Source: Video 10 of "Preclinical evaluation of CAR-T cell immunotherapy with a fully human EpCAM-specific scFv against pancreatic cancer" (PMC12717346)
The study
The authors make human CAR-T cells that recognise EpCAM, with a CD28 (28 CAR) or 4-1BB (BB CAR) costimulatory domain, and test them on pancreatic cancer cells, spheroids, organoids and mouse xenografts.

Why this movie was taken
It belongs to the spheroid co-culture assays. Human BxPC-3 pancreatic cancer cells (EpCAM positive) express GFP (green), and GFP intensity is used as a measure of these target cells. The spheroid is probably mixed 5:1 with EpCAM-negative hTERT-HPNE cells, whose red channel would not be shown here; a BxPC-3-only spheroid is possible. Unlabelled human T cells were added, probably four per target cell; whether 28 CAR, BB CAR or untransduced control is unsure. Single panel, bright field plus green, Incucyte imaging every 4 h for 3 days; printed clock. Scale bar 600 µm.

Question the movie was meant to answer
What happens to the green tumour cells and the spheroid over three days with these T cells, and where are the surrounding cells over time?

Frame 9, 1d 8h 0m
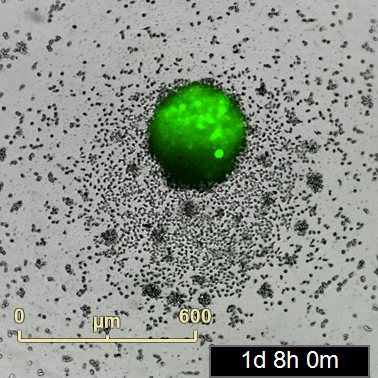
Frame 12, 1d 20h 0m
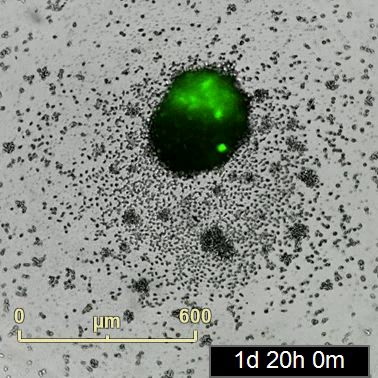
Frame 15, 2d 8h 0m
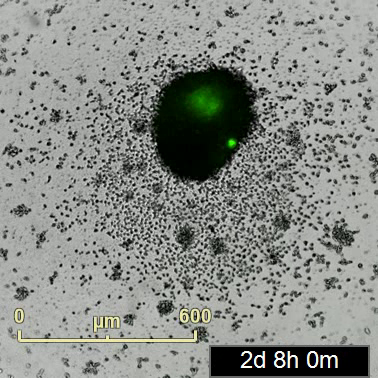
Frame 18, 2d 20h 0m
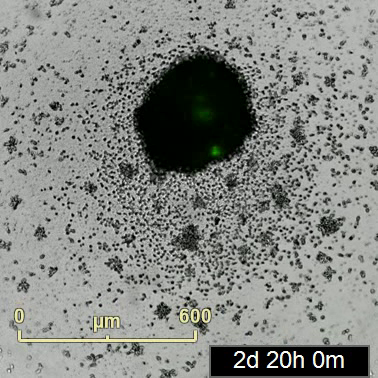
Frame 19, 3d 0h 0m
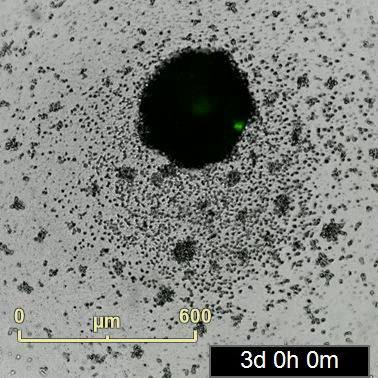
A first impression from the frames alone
A bright cluster outlasts the tumour although T cells surround its side. In the frames, a compact bright body is conspicuous from 28 h, remains sharply bounded while tissue around it loses GFP, and is still present and two-lobed at 72 h. It lies on the heavily attacked side, so lack of T cells nearby is a poor explanation. The notes find its brightness steady to 56 h, then reduced, but no lower at 72 h than at 68 h. Inference: low or masked EpCAM, perforin or apoptosis resistance, a cell-in-cell structure shielding an inner cell, or a sealed dead remnant holding GFP. Two lobes could mean two cells, fragmentation or a late division; the frames cannot choose.

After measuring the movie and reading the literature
One bright green speck outlasts the dying tumour
In one tumour ball attacked by engineered T cells, a single round green speck about the size of one to a few cells kept its fluorescence roughly a day longer than the tissue around it before fading, and the movie cannot tell a surviving cell from a dead one that is still sealed.

What cannot be tested comes first: nothing in this movie reports whether a cell is alive, so resistance, shielding and death of the bright body are all open. The result is one body in one of four killing movies of GFP-only spheroids.

The movie shows a ball of GFP-expressing pancreatic cancer cells losing its green from below upward while T cells gather. Sister movies suggest it is the 28 CAR well at two T cells per tumour cell, with no second cell type, and Fig. 3A appears to show the same well.

In the darkened part one round body stays bright. It can be followed in small steps from 28 to 68 h, and at 48 h its contrast is 141 against 38 for the next spot. At 72 h the only bright object lies 100 µm away relative to the centre, more than twice any earlier step. It is probably the same body, since nothing remains at the old place, but a turn of the whole spheroid by the required angle was not confirmed. That object holds about an eighth of the remaining green.

The first reader's steadiness to 56 h cannot be judged because the display is clipped. The signal even rose between 28 and 36 h. From 60 to 72 h, unclipped, it fell about 30%. The two lobes are a shallow notch at the limit of resolution. T-cell contact is not seen: the spheroid is opaque and depth unknown.

Is it exceptional? Spots of contrast 50 last at least 37 h beyond half-loss of green here, against 8.5, 12 and none in three sister wells. Yet MOESM6 has a nearly equal spot when matched for 10% green left, and weak spots there brighten again at 60-64 h. Persisting specks are therefore not unique; this is the longest bright one in a small sample.

The simplest account is a small cell or clump whose membrane stayed closed. In A549 cells GFP was similar in live and apoptotic membrane-intact cells and dropped when membranes were damaged. Lack of growth and late fading favour a sealed dying remnant (about 0.5) over a cell killed late (about 0.28), but the long persistence and early rise speak against certainty. Cell-in-cell shielding is weakened by a report that mouse pancreatic lines do not form such structures; BxPC-3 was not mentioned.

The source paper does not mention the body and plots only total GFP. What is left is a caution from one well: residual GFP need not mean residual living tumour, and this is not evidence of escape. A dead-cell dye and caspase reporter would settle it.

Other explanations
(1) Living cell or clump killed late by chance. For: lower T-cell dose inferred for this well; bright spots end sooner after half-loss in both apparent 4:1 wells; cells hit sparsely can recover (PMC8410835). Against: the likely matched-dose well MOESM10 has no such body; tissue around it in projection had dimmed by about 40 h. About 0.28.
(2) Stable resistance through low or masked EpCAM or death resistance. For: longevity. Against: no growth, signal falls after 60 h; the line stains EpCAM-positive. A rare negative cell is not excluded. About 0.08.
(3) Cell-in-cell shielding. For: round form; described after T-cell attack. Against: the same paper says mouse pancreatic tumour lines did not form them; BxPC-3 is not mentioned. Nothing inside the body is resolved. About 0.05.
(4) Fluorescent debris not derived from an intact cell. For: sharp edge, never seen to form. Against: travels in the spheroid over many frames and changes shape. About 0.09.
Display artefact as sole cause is excluded by its changing position; clipping does exaggerate its steadiness.

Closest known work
Nearest: PMC6100089 (opened, passages). Same: GFP stays in apoptotic membrane-intact cells and goes with membrane damage, so GFP alone does not report life. Differs: A549 cells, toxins, flow cytometry. Left as new: only one visual case in a CAR-T-treated spheroid, with state unproven.
PMC9489212 (opened, passages): cells surviving T cells inside other cells; differs by proving viability, and lists mouse pancreatic lines as non-formers.
PMC8410835 (opened, passages): sublethal hits, survival when T-cell density is low; single-cell, collagen.
PMC8744335 (opened, passages): CAR-T-treated spheroids with live core and dead rim by dye; no lone bright body in the passages.
PMC12839577 (opened): search words returned only a reference-list fragment, so uninformative.
Six searches found no report of such a body; too few to show absence.

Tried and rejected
Nearest-peak tracking lost the body at 72 h (a check values for frames 19-20 are wrong); seeded tracking replaced it. My earlier statement that a 38-degree turn of the spheroid explained the 68-72 h change was tested and withdrawn: the outline does not support that angle. My earlier 'never brightens' and 'monotonic' were wrong for 28-36 h and 52-56 h. Frame 20 as a 76 h point: rejected, duplicate. Backtracking before 28 h: rejected. Division or fragmentation from the two-lobed frame: beyond resolution. Mixed-spheroid 4:1 identity: rejected from sister movies.

